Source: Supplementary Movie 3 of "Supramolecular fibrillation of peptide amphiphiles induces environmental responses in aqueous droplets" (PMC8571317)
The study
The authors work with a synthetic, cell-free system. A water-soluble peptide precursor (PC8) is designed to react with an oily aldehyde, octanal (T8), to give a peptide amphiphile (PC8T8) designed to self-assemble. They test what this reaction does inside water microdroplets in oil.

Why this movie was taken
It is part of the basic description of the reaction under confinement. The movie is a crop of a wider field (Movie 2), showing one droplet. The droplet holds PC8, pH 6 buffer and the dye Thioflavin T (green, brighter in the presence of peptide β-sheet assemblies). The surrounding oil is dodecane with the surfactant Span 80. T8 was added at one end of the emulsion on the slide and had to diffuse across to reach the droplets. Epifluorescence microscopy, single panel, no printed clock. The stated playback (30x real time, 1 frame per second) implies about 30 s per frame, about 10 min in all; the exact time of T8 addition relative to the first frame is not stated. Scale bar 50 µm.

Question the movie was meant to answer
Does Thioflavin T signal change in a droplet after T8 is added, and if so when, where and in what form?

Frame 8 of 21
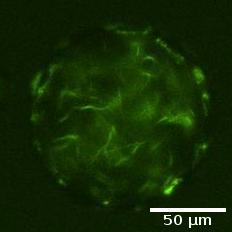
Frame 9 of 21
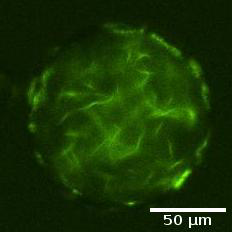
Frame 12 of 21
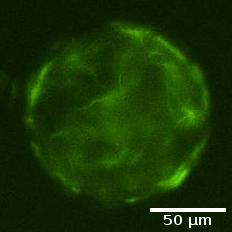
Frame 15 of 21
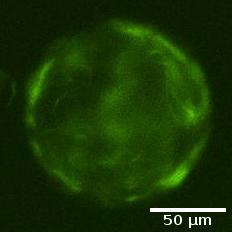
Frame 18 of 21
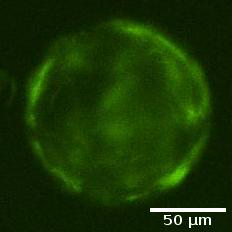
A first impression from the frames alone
A PC8T8 bundle appears to compact into a long-lived star-shaped focus with radiating fibres. Seen: in frames 8-9 this site holds an elongated, splayed band of fibres with one bright end. By frame 10 most signal sits in a compact spot, and from frame 12 on the close-up shows short rays spreading from one centre, which stays nearly in place to frame 21 while its halo shrinks or dims. The notes do not describe it. Known: amyloid-like and peptide fibres can form spherulites or asters by radial growth from one nucleus. Inference: here the order looks reversed, with a bundle forming first and then gathering to a point, so interfacial flow, capillary pull at a surface anchor or lateral attraction between fibres could collapse it without any motor. A bundle tilting to an end-on view, or a different part of it coming into focus, could give the same picture.

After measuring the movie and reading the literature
Fibre band fades, leaving a bright knot
In one water droplet, a band of newly formed peptide fibres disappears within about two minutes while the bright spot at its end stays for at least six minutes, briefly showing short rays, but the pictures cannot show whether the band was pulled in, turned end-on, dispersed or left focus.

Whether a bundle collapses into a star cannot be tested in this movie: it is widefield, about 30 s per frame, one droplet. What can be tested mostly speaks against it.

When octanal reaches the droplet, peptide fibres appear throughout it between frames 7 and 8. At one site near the right edge they form a splayed band about 30 µm long with a bright end. Over one to two minutes the band vanishes and the bright end remains, in 13 of 13 frames from 9 to 21. The aspect ratio falls from 2.85 to 1.02, and the band's excess signal falls by three quarters between frames 9 and 12. Rays are also visible in the separately encoded parent movie.

The first reader's account needs two corrections. The spot was not built by gathering: at frame 9 it is already in place, with 172 of its later maximum of 182 grey levels. And the star is brief: radial order is near zero in frames 8-9, about 0.4 in frames 10-13, and 0.11-0.29 afterwards, never outstanding among other bright maxima.

Does the band collapse into the spot? In favour, the spot gains signal and keeps unusually high contrast. Against, band plus spot lose a third of their signal; 16 of 18 other bright sites gain too, 7 of them more; 14 of 31 bright interior windows fade at least as much; and in frame 10 the band is weakest beside the spot while its far part persists. This fits the droplet-wide move of fibres from core to edge that the authors describe and plot from this same droplet. A splayed brush turned end-on or an arm leaving focus would look alike. The cause is untested.

Two rayed nodes in other droplets of Movie 2, picked by eye, are weak parallels from the same recording. Of five movies opened, none gives an independent case.

The source paper shows stars of this peptide in bulk water (Fig. 1a), and Fig. 2e shows this site without comment. Fig. 4 and Supplementary Figs 2, 8, 11 and 12 were not viewed as images. Motor-free asters are known for crosslinked or crowded actin. What is left as new is a rayed knot of this peptide inside a droplet, and an unproven bundle-first order to which I give about 0.12. A fast z-stack with labelled peptide would decide it.

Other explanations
1) True gathering of a bundle into an aster. For: aspect ratio falls, focus excess +66% f9-f11, radial index rises to about 0.4, droplet D looks similar. Against: spot pre-exists, sum falls by a third, gain not specific (7 of 18 sites gain more), and in frame 10 the gap opens next to the spot while the far part persists, not what a simple pull-in predicts. About 15%.
2) Splayed brush turning end-on. For: an end-on brush looks like a star. Against: no direct evidence; about 30 µm would have to swing along z. Within the best explanation; about 25% on its own.
3) Aster nucleated early with one dominant arm, as in bulk. Against: radial index 0-0.05 in f8-9. About 15%.
4) Overlap of unrelated fibres. For: dense field, rank only 0.81-0.94. Against: position stable in 13 of 13 frames. About 10-15%.
5) Compression artefact: disfavoured, seen in both encodings, though one recording.
Rivals 2-4 overlap with the best explanation, so the figures do not sum to 100.

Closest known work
Nearest: PMC8571317 (source, opened): asters of the same peptide in bulk, core-to-edge reorganisation in droplets. Left as new: only a rayed knot inside a droplet and the order band-then-knot, both from one recording and the order's mechanism untested.
PMC8478941 (passages opened): motor-free peripheral and central asters of crosslinked actin in vesicles; thin bundles form early and template them. Same: confined, motor-free, edge-located. Differs: actin, crosslinkers, lipid vesicles.
PMC9481034 (passages opened): actin asters by depletion attraction, still changing before settling. Differs: crowding agent, mm scale, slow. It cites Huber et al. 2015 (not opened).
PMC11322001 (passages opened): peptide fibres at the cortex of water-in-oil droplets; no asters in the passages read.
PMC10367440 and PMC12934255: search abstracts only, not opened.

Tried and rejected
Whole-frame drift of 0.0 px was locked on the scale bar; redone. Signal conservation as proof of gathering: failed, sum falls by a third. Focus gain as specific: failed, 16 of 18 other sites gain and 7 gain more. Arm loss as special: failed, 14 of 31 windows as low. Ridge shortening from the far end, stated in my first draft: withdrawn, since frame 10 is weakest next to the spot. Star lasting to frame 21: not supported. Automated star count in Movie 2: unspecific, 88 persistent spots including scale-bar text, so no prevalence claimed. Movie 4: no clear stars, uninformative. Movie 10b: unreadable.

